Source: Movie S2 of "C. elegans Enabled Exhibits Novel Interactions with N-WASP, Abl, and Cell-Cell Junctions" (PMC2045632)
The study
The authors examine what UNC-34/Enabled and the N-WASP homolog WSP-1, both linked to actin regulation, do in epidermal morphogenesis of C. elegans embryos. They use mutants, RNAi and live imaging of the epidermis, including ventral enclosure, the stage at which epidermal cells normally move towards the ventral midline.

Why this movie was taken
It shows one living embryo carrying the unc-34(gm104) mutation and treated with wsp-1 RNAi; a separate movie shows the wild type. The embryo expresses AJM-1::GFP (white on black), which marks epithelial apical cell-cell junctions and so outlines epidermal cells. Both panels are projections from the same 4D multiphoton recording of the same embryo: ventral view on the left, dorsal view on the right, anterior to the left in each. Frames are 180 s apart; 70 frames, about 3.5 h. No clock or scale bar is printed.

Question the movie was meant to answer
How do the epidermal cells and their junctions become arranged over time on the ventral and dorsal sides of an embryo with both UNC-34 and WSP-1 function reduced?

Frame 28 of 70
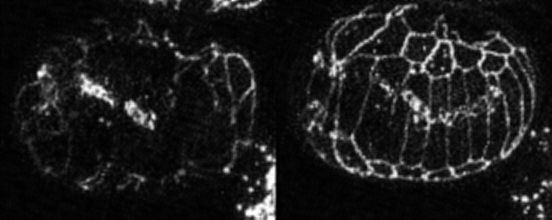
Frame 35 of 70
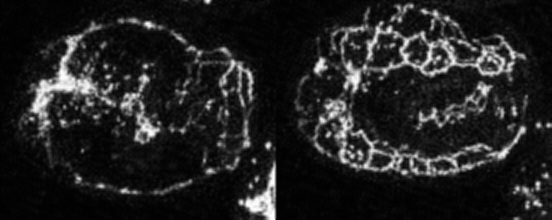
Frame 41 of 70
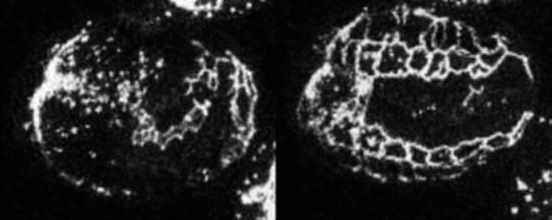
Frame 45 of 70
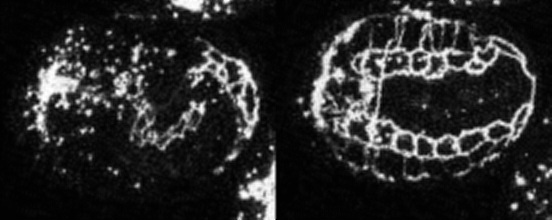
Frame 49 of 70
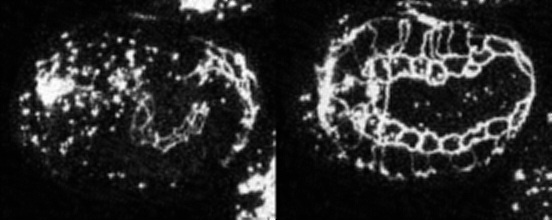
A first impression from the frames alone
The unsealed edge gains a continuous AJM-1 arc only after the advance has failed, then breaks into spaced segments and dots. Seen: in frames 18-26 the flanks show side borders pointing inward but no bright leading edge. By about frames 30-34 a smooth, nearly continuous AJM-1 arc outlines the open belly. By frames 40-44 the flank arc is dashed, then dotted. Established: AJM-1 normally marks contacts between epithelial neighbours, so a long AJM-1 line on an edge without an epidermal partner is unexpected. Inference: the margin may change from a protrusive edge to a junction-bearing contractile cable, or may form contacts with underlying cells. The dots may be cell corners left when the cable fails. Alternatively, cells curling at the edge bring ordinary borders into line.

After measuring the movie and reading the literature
Failed skin edge builds junctions, then slides dorsally
In one mutant worm embryo whose skin fails to close over the belly, the free edge gains a line of junction protein, as the authors report for this kind of embryo, and the line's apparent break-up is mostly the edge sliding round from the belly image into the back image.

Limits first: this is one embryo in projection. Sections, tension tests and a second mutant AJM-1 movie are missing, so neither a free edge nor a cable can be proved here.

In a normal worm embryo, ventral skin cells crawl round the belly, meet their partners and seal. In this embryo, lacking UNC-34 and depleted of WSP-1, they do not. The first reader saw a line of the junction protein AJM-1 appear on the unsealed edge and then break into dashes and dots.

The first half holds on 2 of 2 flanks. The line builds from about frame 28. Its peak rises from 35 to 79 grey levels on the lower flank and from 37 to 101 on the upper, against a roughly 20% rise in mean dorsal-panel brightness. Edge-on viewing may add to it.

The second half is mostly an effect of looking at one panel. Once the panels are aligned, the ventral line fades at frames 40-42 while a line at the same place brightens in the dorsal panel and then moves dorsally, on 2 of 2 flanks. On the lower flank even the pattern of dashes matches between panels at frames 39-41 (r 0.42-0.71, above every shifted comparison). Two results cut the other way: a match above chance also occurs at frame 45, after the ventral line is gone, and lower-flank coverage in the two panels combined falls from 0.93 to 0.79, so some segmentation is real. On the upper flank it does not fall up to frame 46. The dots' origin is untracked; some lie near the edge.

In the one wild-type movie, AJM-1 also marks the pocket edge before sealing: route coverage 0.73 at frame 38 and 0.83 at 40, with a method biased upward. So such a line is not unique to failure, though in wild type it just precedes closure.

The source paper explains both halves: contact-independent 'hemi-junctions' in this genotype, in other enclosure mutants and occasionally in wild type (Fig 1G), and retraction of the epidermis to the dorsal surface (Fig 1B'). A plc-1 study reports the same early AJM-1 accumulation.

A tense cable is untested. Actin lies at these leading edges in fixed embryos (Fig S3B), but tearing is not needed to explain the loss. I score it low: a real appearance already in print, with an apparent break-up due chiefly to projection.

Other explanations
A. Contractile AJM-1 cable that tears into dots: a dorsal-panel line persists when the ventral one is lost, on 2 of 2 flanks. Tension untested; actin enrichment at leading edges is shown in fixed embryos (Fig S3B). A contractile cable may exist, about 15%; tearing as main cause of the ventral loss about 3%. Partial segmentation of the lower edge is not excluded.
B. Ordinary side borders brought into line by curling, or edge-on viewing: oblique short borders at frames 28-32 on the lower flank fit partly. Side borders later meet a separate edge line in the dorsal view (frames 42-50). Sole cause about 10%, contributor about 50%.
C. Contact with underlying non-epidermal cells: not testable without sections, about 8%.
D. Bleaching, focus or scaling: the line brightens in one panel while it fades in the other; about 2%.
E. Seam/ventral-cell border: the line lies beyond the seam row with cells between; about 3%.

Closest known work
PMC2045632 (source, opened): nearest. Same genotype and marker, reports hemi-junctions and dorsal retraction. Left over: only this embryo's time course and that the apparent break-up is a change of panel, which is not a biological finding.
PMC2274882 (plc-1, opened as passages): ventral cells that failed to contact partners 'prematurely accumulated AJM-1::GFP at the migrating edge' (its Fig 3D). Same phenomenon, different mutant.
PMC7710025 (RGA-8, opened as passages): myosin puncta at the front of migrating pocket cells; bears on the cable idea, not on AJM-1.
Searches 23, 24, 25, 27, 28 and 31 gave no closer title or abstract.

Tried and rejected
Fixed-band coverage alone mixed the dorsal edge with the seam row before about frame 36; replaced by aligned ridge tracking. Outermost-pixel timing followed the seam row and was dropped. Uncorrected overlay made the lines look separate; the panel offset explains this. The lumen box gave no opposite handover and is not used. Upper-flank ventral peaks at +6 to +8 px after frame 43 are thought to come from the neighbouring embryo and were ignored. Wild-type path coverage uses endpoints set by eye and a brightest-route search, so it is biased upward. My earlier wording that late dots are separate puncta was too strong: some overlap the edge. Dashes per cell were not counted.

